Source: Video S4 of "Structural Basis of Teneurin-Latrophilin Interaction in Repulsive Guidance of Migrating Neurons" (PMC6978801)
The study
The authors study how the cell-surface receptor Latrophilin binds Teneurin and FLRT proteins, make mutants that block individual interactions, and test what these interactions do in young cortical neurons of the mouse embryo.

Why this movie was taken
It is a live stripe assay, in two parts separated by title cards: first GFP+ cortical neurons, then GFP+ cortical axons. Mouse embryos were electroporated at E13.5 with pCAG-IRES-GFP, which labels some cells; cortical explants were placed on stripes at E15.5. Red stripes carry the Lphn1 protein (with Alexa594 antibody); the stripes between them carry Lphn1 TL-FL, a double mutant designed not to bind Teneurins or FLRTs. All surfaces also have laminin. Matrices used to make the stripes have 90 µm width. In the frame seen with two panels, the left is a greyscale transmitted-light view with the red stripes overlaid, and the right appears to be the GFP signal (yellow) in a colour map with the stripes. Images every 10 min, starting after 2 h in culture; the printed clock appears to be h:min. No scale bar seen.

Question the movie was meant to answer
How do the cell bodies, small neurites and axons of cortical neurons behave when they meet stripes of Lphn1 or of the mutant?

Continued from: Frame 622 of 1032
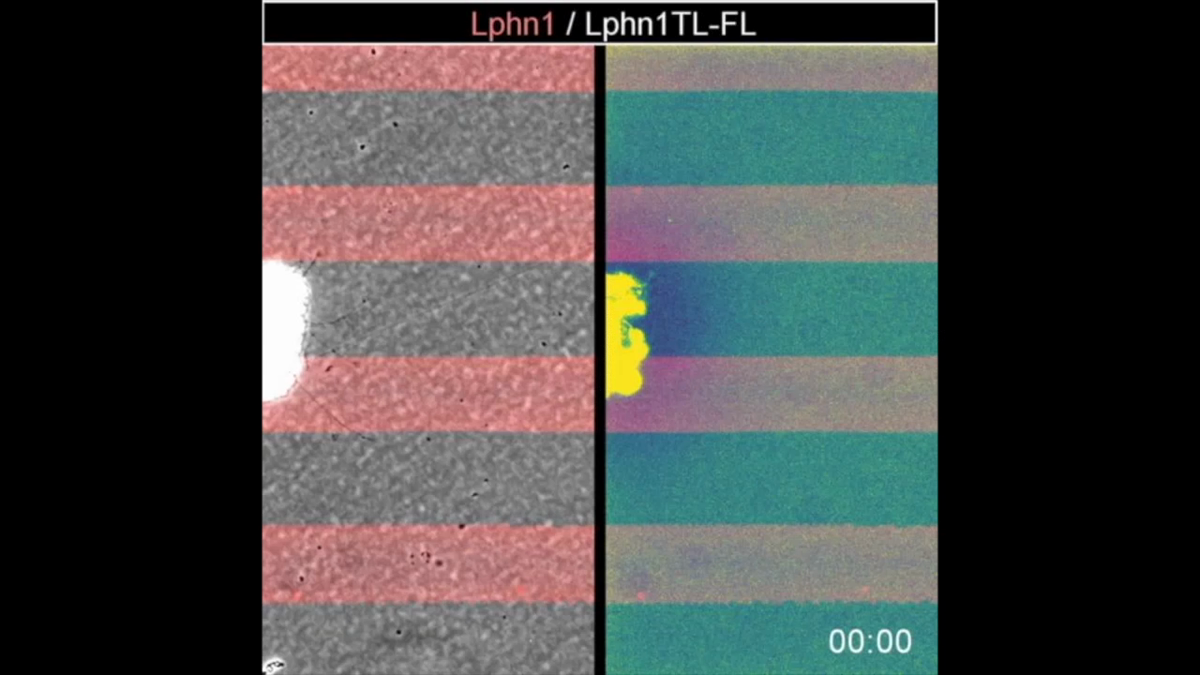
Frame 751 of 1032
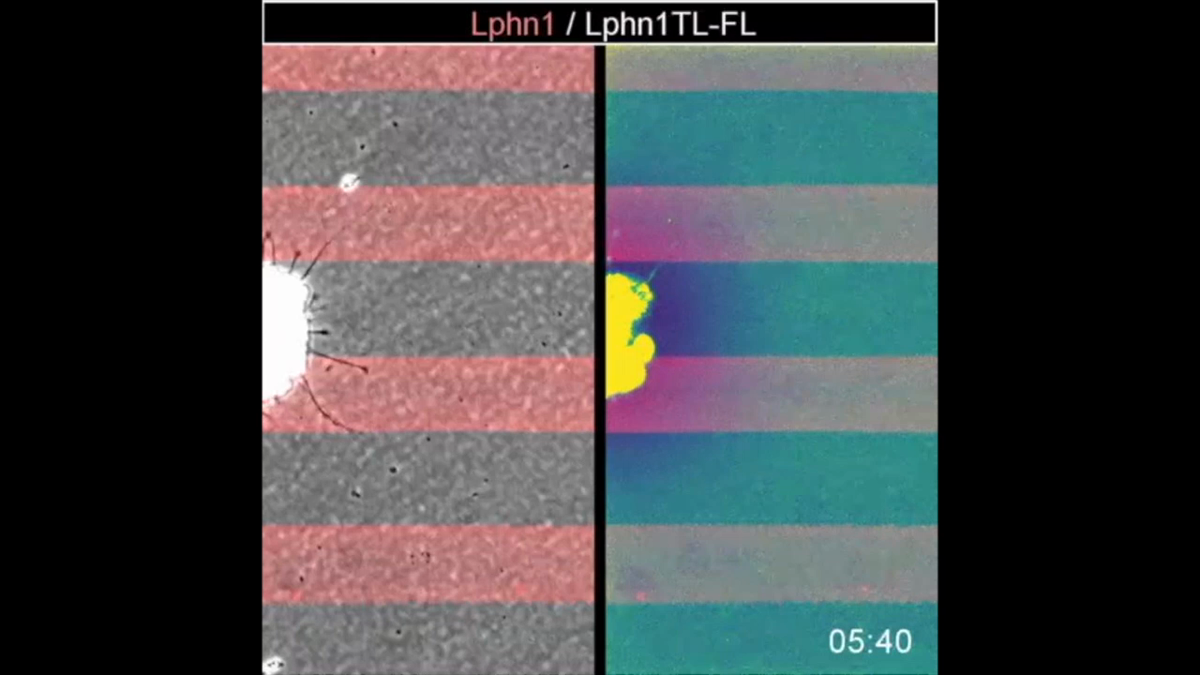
The explant is now sending out several axon-like processes, and they enter Lphn1 without an obvious turn at the border. On its upper corner a thin GFP+ process reaches the Lphn1 border, probably matching the unlabelled-view process whose tip lies inside that stripe. On the right flank another process leaves the mutant at a shallow angle, crosses the border by about 03:10, and has its thickened tip just inside Lphn1 by 05:40. Growth cones thus seem to keep enough traction on Lphn1, probably through integrins on laminin, though shallow entry tests sensing weakly.

The lower diagonal process first extends about 20 µm onto the mutant, then loses that distal part and bows, ending at the exit border by 03:50. This is a withdrawal from the mutant, so it is no evidence of repulsion by Lphn1.

Two unlabelled neurons, recognisable by their leading processes, also move out over the upper Lphn1 stripe from 01:10. One sends its process onto the far mutant, but its soma turns back at that border near 03:30 and apparently returns along its trailing process to the explant by 05:00. The other shuttles across the stripe and stops just beyond it by 05:40. These somata move freely on Lphn1 and even turn back facing the mutant.

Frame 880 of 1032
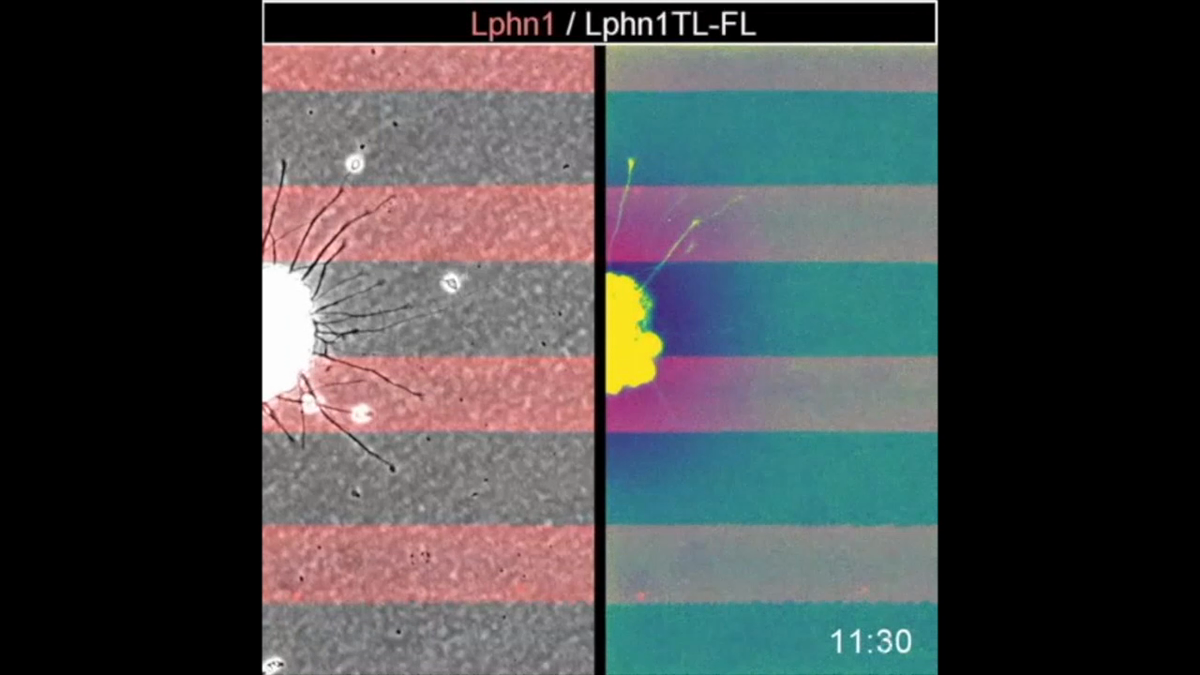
Axons now elongate across both proteins with no visible turn or collapse at the borders, in contrast to the reversals of the migrating neurons. One GFP+ growth cone advances through the upper Lphn1 stripe, slows near its far edge between about 08:00 and 09:20, then continues onto the next mutant stripe. It averages roughly 12 µm/h from 06:40 and does not regain its earlier pace beyond the border. A second GFP+ axon meets Lphn1 near 08:40, runs straight in from the mutant and keeps extending at about 18–20 µm/h. Its crossing is the stronger test, because outgrowth does not falter on reaching Lphn1. A fainter GFP+ growth cone runs ahead of it and nears the far border.

The lower diagonal process, earlier stalled at its exit border, also moves onto the mutant, so that stall was temporary. The right-flank axon grows deeper into Lphn1. Integrin–laminin traction probably sustains these growth cones whether or not they sense Lphn1.

A neuron with a leading process leaves along the mutant by 06:40. It touches the upper Lphn1 border near 08:20 and again near 10:20, each time returning to the mutant, as repulsion would predict. Two other somata stay on the lower Lphn1, so the somata still vary.

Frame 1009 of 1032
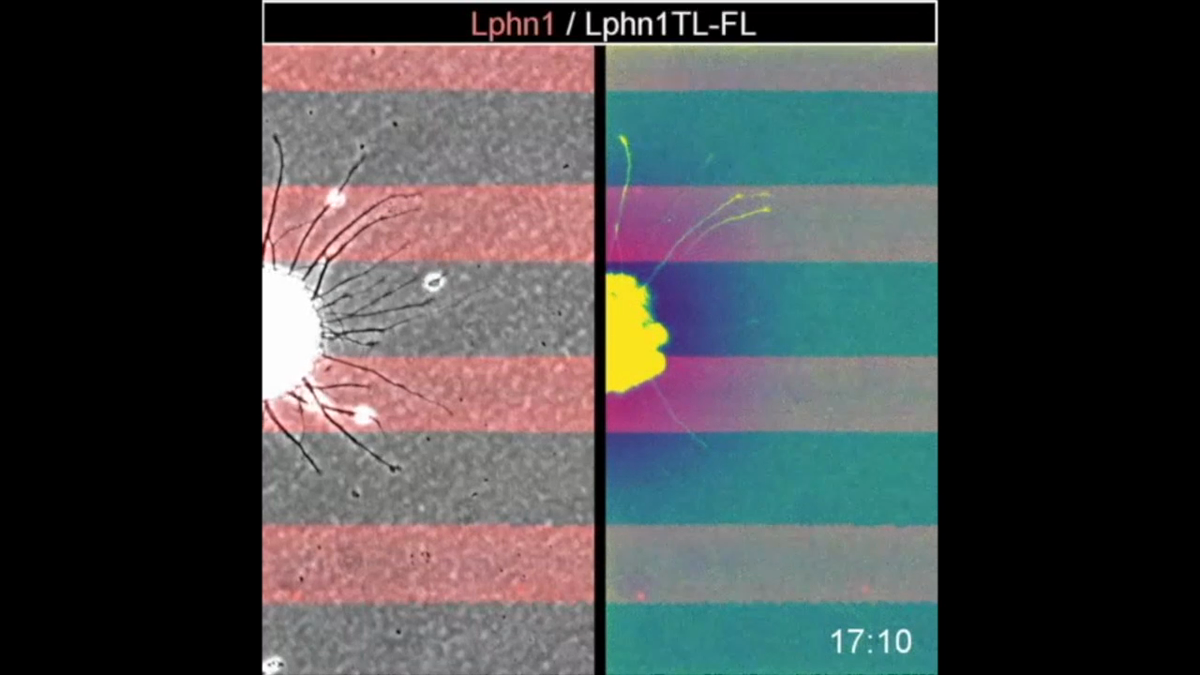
Axons keep growing on Lphn1 as well as the mutant, and the clearest new behaviour is bending within Lphn1 rather than away from it. Three GFP+ growth cones in the upper Lphn1 stripe curve to run along it, short of the far border. The faint leader bends first, and a brighter axon keeps to the same course, so contact with the leader probably guides it. The third, just inside Lphn1 at 11:30, gains roughly 100 µm by 15:40 on its own parallel path about 15 µm away, draws level with the leader, and then stalls. Lphn1 clearly sustains traction here. Because the third axon curves without touching the others distally, following cannot be the whole explanation; Teneurin/FLRT retention or an intrinsic turning tendency could contribute.

Other axons leave Lphn1 freely. The leading GFP+ axon continues over the upper mutant at about 4–5 µm/h overall, most of it before 14:30. A faint GFP+ process beside the lower diagonal axon is already on the mutant by 13:20, probably following that pioneer, whose own tip has stalled.

An unlabelled soma returns from the upper mutant to just inside Lphn1 by about 14:20, apparently along an axon. Another, on the mutant, rests against the upper Lphn1 border from about 13:50 and turns back by 16:30 without entering.

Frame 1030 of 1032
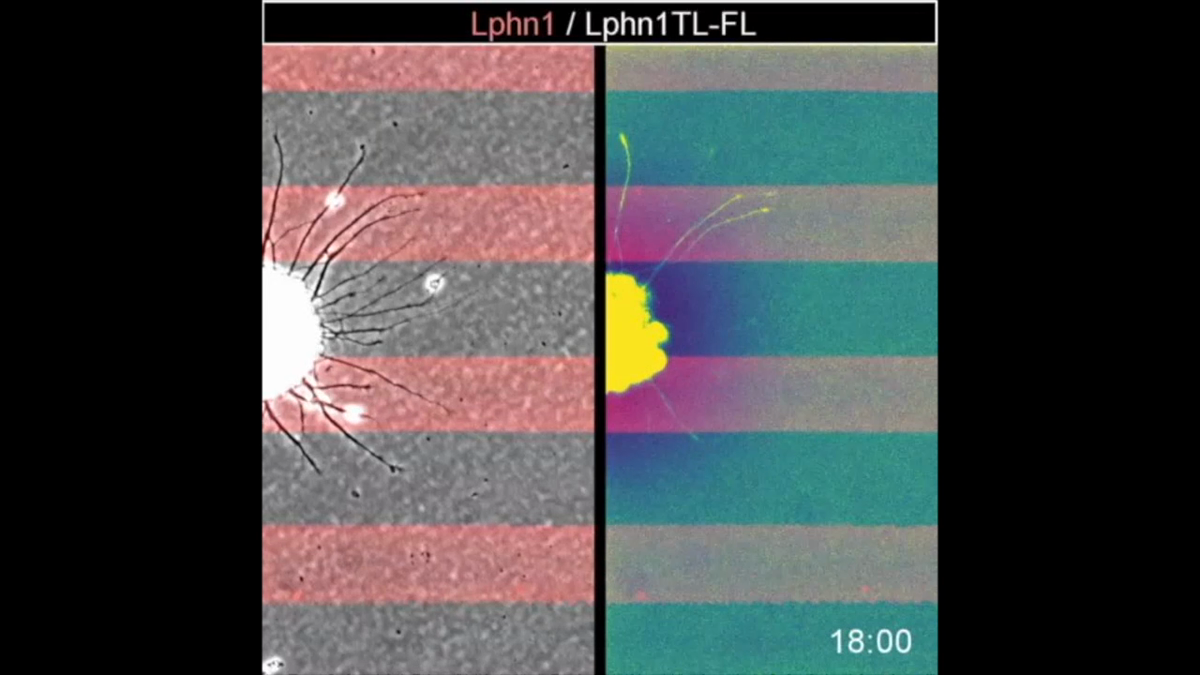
Most axons end the movie pausing, on both proteins alike. From 17:10 to 18:00 the three GFP+ growth cones curved along the upper Lphn1 stripe hold their places, gaining at most a few micrometres without collapsing or leaving. The leading GFP+ axon is equally still on the mutant. Stalling is therefore not specific to Lphn1, and these growth cones are probably keeping their adhesions while actin-driven advance has slowed. Some unlabelled tips still advance on either protein: one gains roughly 10 µm on the upper mutant and another about 7 µm into Lphn1. The faint GFP+ process below the explant seems about 10 µm shorter, ending just on the mutant side, but its signal is close to background.

An unlabelled soma on the lower Lphn1 stripe shifts slightly towards the explant, which is ordinary wandering.

Across the movie, axons crossed and occupied Lphn1 without consistent turning, whereas several migrating neurons withdrew neurites or reversed at it. With one explant each this is only suggestive, but it agrees with the published stripe-assay result that Lphn1 repels cortical neurons and not their axons [PMC7527468]. Both receptors are reported to be uniformly distributed on the neuron surface, so downstream signalling may differ.

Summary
Young cortical neurons pull themselves over laminin behind a gripping process, while axons extend by growth cones. Surface receptors, probably Teneurins and FLRTs, can read the Lphn1 stripes.

In the neuron part, somata surrounded the explant at 00:00 and had dispersed over both proteins by 05:40, one crossing a whole Lphn1 stripe. A GFP+ neuron above the explant sent a process some 55 µm into Lphn1 by 08:40, lost it by 09:20 and stayed on the mutant. Another entered Lphn1 by about 01:50, was back at the border by 08:30 and had left it for the mutant by 14:20. A third entered the upper Lphn1 stripe by 15:50, turned back near its far border after 16:50, and moved out onto the mutant by 18:00. Many unlabelled somata remained on Lphn1, and several turned back at its far border.

In the axon part, one process already crossed Lphn1 at 00:00, and others entered it by 05:40. A GFP+ axon crossed the upper Lphn1 stripe between about 06:40 and 09:30. Three more later curved along that stripe and paused there, without collapsing, from 17:10 to 18:00, while the leading axon paused on mutant. A neuron on the mutant repeatedly touched the Lphn1 border and turned away.

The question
The movie answers partly. Neuronal somata and their small neurites enter Lphn1 but sometimes pause, withdraw or reverse, consistent with weak repulsion (frames 235–514, especially 364, 493 and 514). Three things weaken the case. Neurons also reverse inside Lphn1 when facing the mutant (frames 364, 493 and 751); somata near the explant are only about a fifth sparser per area on Lphn1, without progressive sorting; and in the companion movie on uniform coatings (Video S1), tracks double back with no border present. Axons enter, cross and stay on Lphn1 without consistent turning or collapse (frames 622–1030, especially 880 and 1030), so they appear less sensitive. This agrees with the published finding that Lphn1 repels cortical neurons but not their axons, and that the double mutant elicits no response [PMC7527468]. Each part shows one explant and few GFP+ cells. The mutant lacks both binding activities, so the movie cannot separate Teneurin from FLRT effects.

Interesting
1. Three GFP+ growth cones curve inside Lphn1 near its far border (frames 1009 and 1030). Two share a course, so one probably follows the other, but the third curves on a separate path about 15 µm away. Lphn1 might retain some axons, or they might share a turning tendency. The curve is clear; its cause is uncertain. Tracking isolated axons at both border types, with mutant-only stripes as a control, would separate these.

2. The GFP+ neuron leaving Lphn1 covers roughly 55 µm in 30 min after a pause (frame 514), yet it had entered Lphn1 in a similar burst of roughly 50 µm in 30 min (frame 493). The bursts are clear, and their similarity argues against a special release from Lphn1; ordinary saltatory soma movement is simpler. Imaging centrosome, nucleus and myosin II, and comparing bursts in both directions and on uniform substrates, would test it.

3. The first explant releases many somata, whereas the second sends out axons with few somata (frames 235 and 1030). Explant region, cell composition or maturity might set both output and sensitivity, confounding the neuron–axon comparison. The difference is clear, its cause unknown. Staining explants for neuronal stage, Teneurins and FLRTs, and scoring somata and axons from the same explant, would help.

